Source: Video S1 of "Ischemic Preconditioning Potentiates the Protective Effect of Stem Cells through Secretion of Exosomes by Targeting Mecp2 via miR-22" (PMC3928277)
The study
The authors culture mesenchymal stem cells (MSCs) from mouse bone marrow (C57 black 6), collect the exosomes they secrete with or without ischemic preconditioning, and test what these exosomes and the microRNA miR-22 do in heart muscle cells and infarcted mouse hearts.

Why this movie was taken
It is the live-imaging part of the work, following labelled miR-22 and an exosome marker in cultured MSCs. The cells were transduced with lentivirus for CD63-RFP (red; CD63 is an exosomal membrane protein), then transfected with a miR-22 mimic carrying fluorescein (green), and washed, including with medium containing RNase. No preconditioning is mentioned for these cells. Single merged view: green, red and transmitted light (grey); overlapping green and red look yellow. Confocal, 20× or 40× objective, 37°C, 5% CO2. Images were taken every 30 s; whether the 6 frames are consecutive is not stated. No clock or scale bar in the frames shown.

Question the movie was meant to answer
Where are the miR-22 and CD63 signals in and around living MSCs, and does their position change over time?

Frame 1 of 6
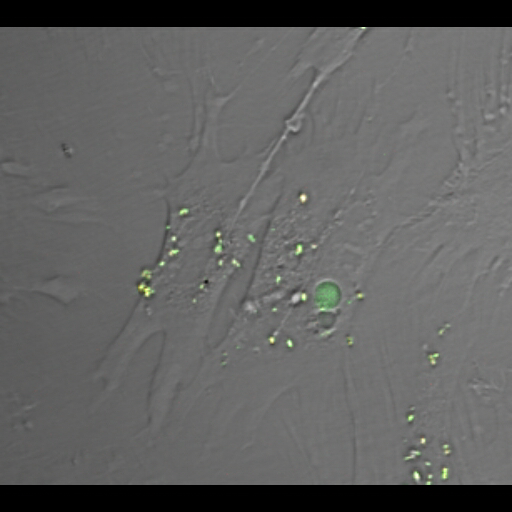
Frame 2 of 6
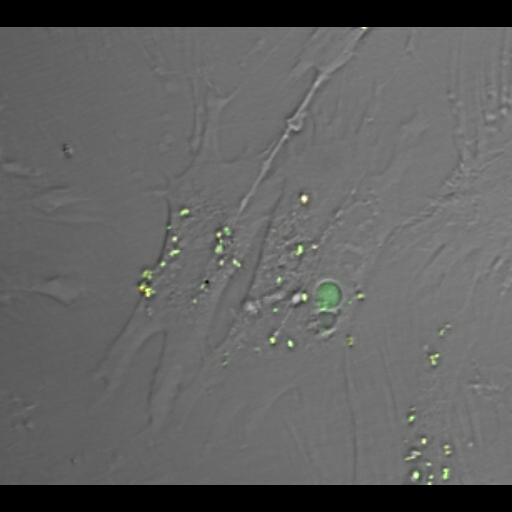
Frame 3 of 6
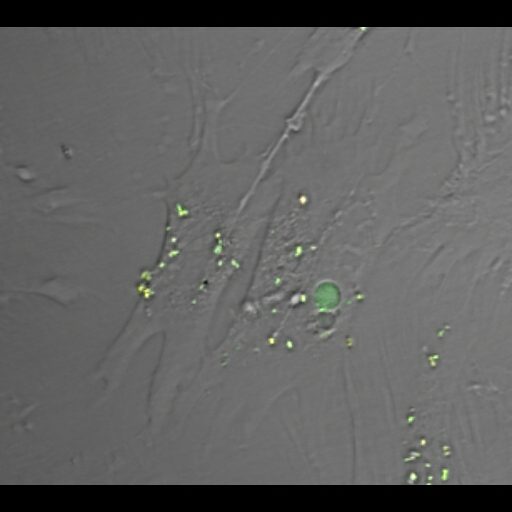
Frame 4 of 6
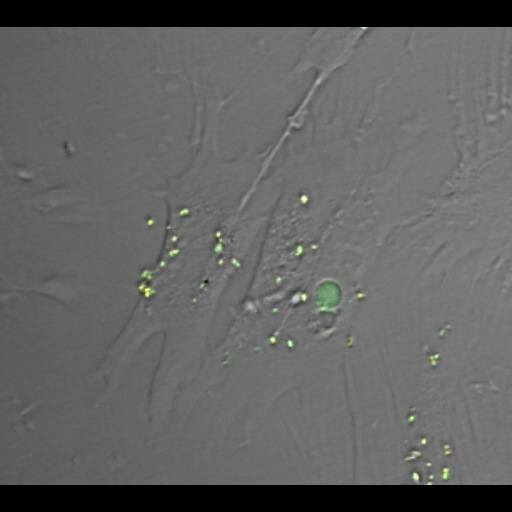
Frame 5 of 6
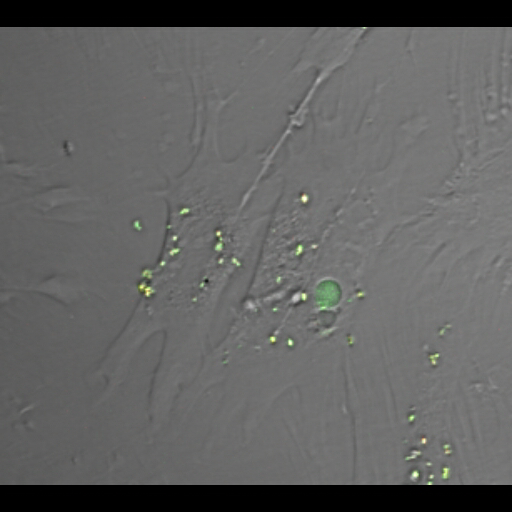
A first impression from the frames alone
One mainly miR-22 object probably travels across and off a cell while nearly all other puncta stay put. Frames: a two-lobed miR-22 punctum beside the furrow disappears, and similar ones appear in turn by the short row, at the marginal pair, beyond the margin and near a neighbour. Each step is outward, but step sizes are unequal (about two to eight punctum widths). Inference: these are probably one object. Motor-driven export, transfer through a thin lamella, or a loose particle drifting above the cell all fit. The margin causes no evident pause and the object seems to turn, which favours a loose particle. If it is inside a compartment, it would be a rare directed miR-22 carrier with little CD63, which the CD63-exosome model does not predict.

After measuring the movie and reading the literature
The "shed exosome" may be a drifting particle
The one glowing speck that seems to leave a stem cell, which the authors present as exosomes being released, moves with nearly the same average velocity as one unlabelled speck elsewhere in the same movie, so it is more likely loose material drifting in the medium than something the cell exported, though its height was never measured.

The missing test comes first: nothing in this movie gives height, so no one can say from it whether the object lies inside, under or above the cell. It is also one object in one six-frame movie, with no second movie for repetition.

The first reader's observation holds. One labelled object travels about 154 pixels up and left, past the cell margin, while none of 25 measured fixed puncta steps more than 1.45 pixels. 'Mainly miR-22' is only partly right. Red is low in frames 1, 2 and 5, but the red/green ratio reaches 0.64 in frame 4, above the typical fixed punctum. Bleed-through is under 1%. The object also alternates between two-lobed and compact, as a tumbling or refocusing composite would.

The new evidence is an unlabelled rod, seen in transmitted light, which also crosses the field and changes orientation. Automatic linking, free to choose any direction, found this rod's route and no other; shuffled frame orders matched the track count in at most 2.8%. Its mean step is (-28,-5) pixels and the labelled object's is (-30,-9). A random heading would agree this well 4% of the time. That is suggestive from one companion. Against it, the individual steps do not correlate, so only mean drift is shared, not lock-step motion. A leftward ring was too insecure to count.

This motion is the source paper's centrepiece. Figure 3B arrows it in all six frames, and the text calls it the first direct view of miR-22-loaded exosome shedding. The figure's labels run from 0.5 to 3 seconds while Methods states 30-second intervals. At 30 seconds its speed fits motors as well as drift, so speed does not decide. The paper's exosomes average 57 nm; this body is resolved over several pixels, although no scale is given. In CD63-pHluorin work, multivesicular-body fusion appears as local bursts, often with exosomes held at the surface, which differs from what is seen here.

I judge a loose drifting particle about 75% likely, intracellular transport then export 10%, and the authors' exosome shedding 7%. Flow, extracellular position and composition are inferred, not tested. Since the event is already published, novelty is low; what remains is a caution about how this one showcased object was read. Fast z-stacks with free tracer beads, or a cell-impermeant quencher, would settle it.

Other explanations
(1) Authors' reading, shedding of miR-22/CD63 exosomes from cytosol (about 7%). For: real red signal, path ends outside the visible margin. Against: resolved two-lobed body, no local release burst visible, continued long steps off the cell, and an unlabelled particle with the same mean drift. (2) Motor transport inside the cell, then export or passage through an unseen lamella (about 10%). For: speed at 30 s fits. Against: no slowing confined to the margin, continued motion beyond it, drift companion. (3) Particle riding on the cell surface or a process (about 5%). For: would give irregular steps. Against: no process seen along the route. (4) Separate spots entering and leaving focus (about 3%). Against: exactly one new strong spot per frame, similar green except frame 3 (merged) and a dimmer frame 6. (5) Stage drift or repeated frames: excluded, shifts <=1.4 px and every pair of successive frames differs. Nature of the particle is open: no reagent-only or unlabelled control.

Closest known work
Nearest: PMC3928277 (opened), same object in Fig. 3B and Video S1, read as exosome shedding. What is left as new is only the re-reading: an unlabelled particle with matching mean drift, the varying red/green ratio, and the time-label conflict. PMC5839777 (passages opened): CD63-pHluorin shows multivesicular-body fusion as local bursts, mean 106.55 s, with exosomes often attached to the surface; differs from a resolved body gliding off. PMC3756018 (passages opened): labelled MSC microvesicles added to cardiomyocytes, hourly time-lapse of uptake, not release. PMC4393195 (passages opened): gap-junction versus exocytotic siRNA delivery. Not opened, listing only: PMC7190671, PMC2699663. No published critique of this movie surfaced in seven searches; weak evidence of absence.

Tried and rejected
Stage drift and repeated frames. Green bleed as the source of red (under 1%). Red/green offset from sequential scanning: mostly under 1 px, except frame 3 where it overlaps a fixed punctum. Second labelled traveller: none, only flicker at fixed bodies. Left-edge blob: changes in place. Ring as a third tracer: dropped, frame 6 score 4.5 is below its null maximum 9.9, and frames 3 and 5 are insecure. Matching step-by-step motion of the two travellers: not found (x 0.32, y -0.54). Figure S1 image: could not be opened.

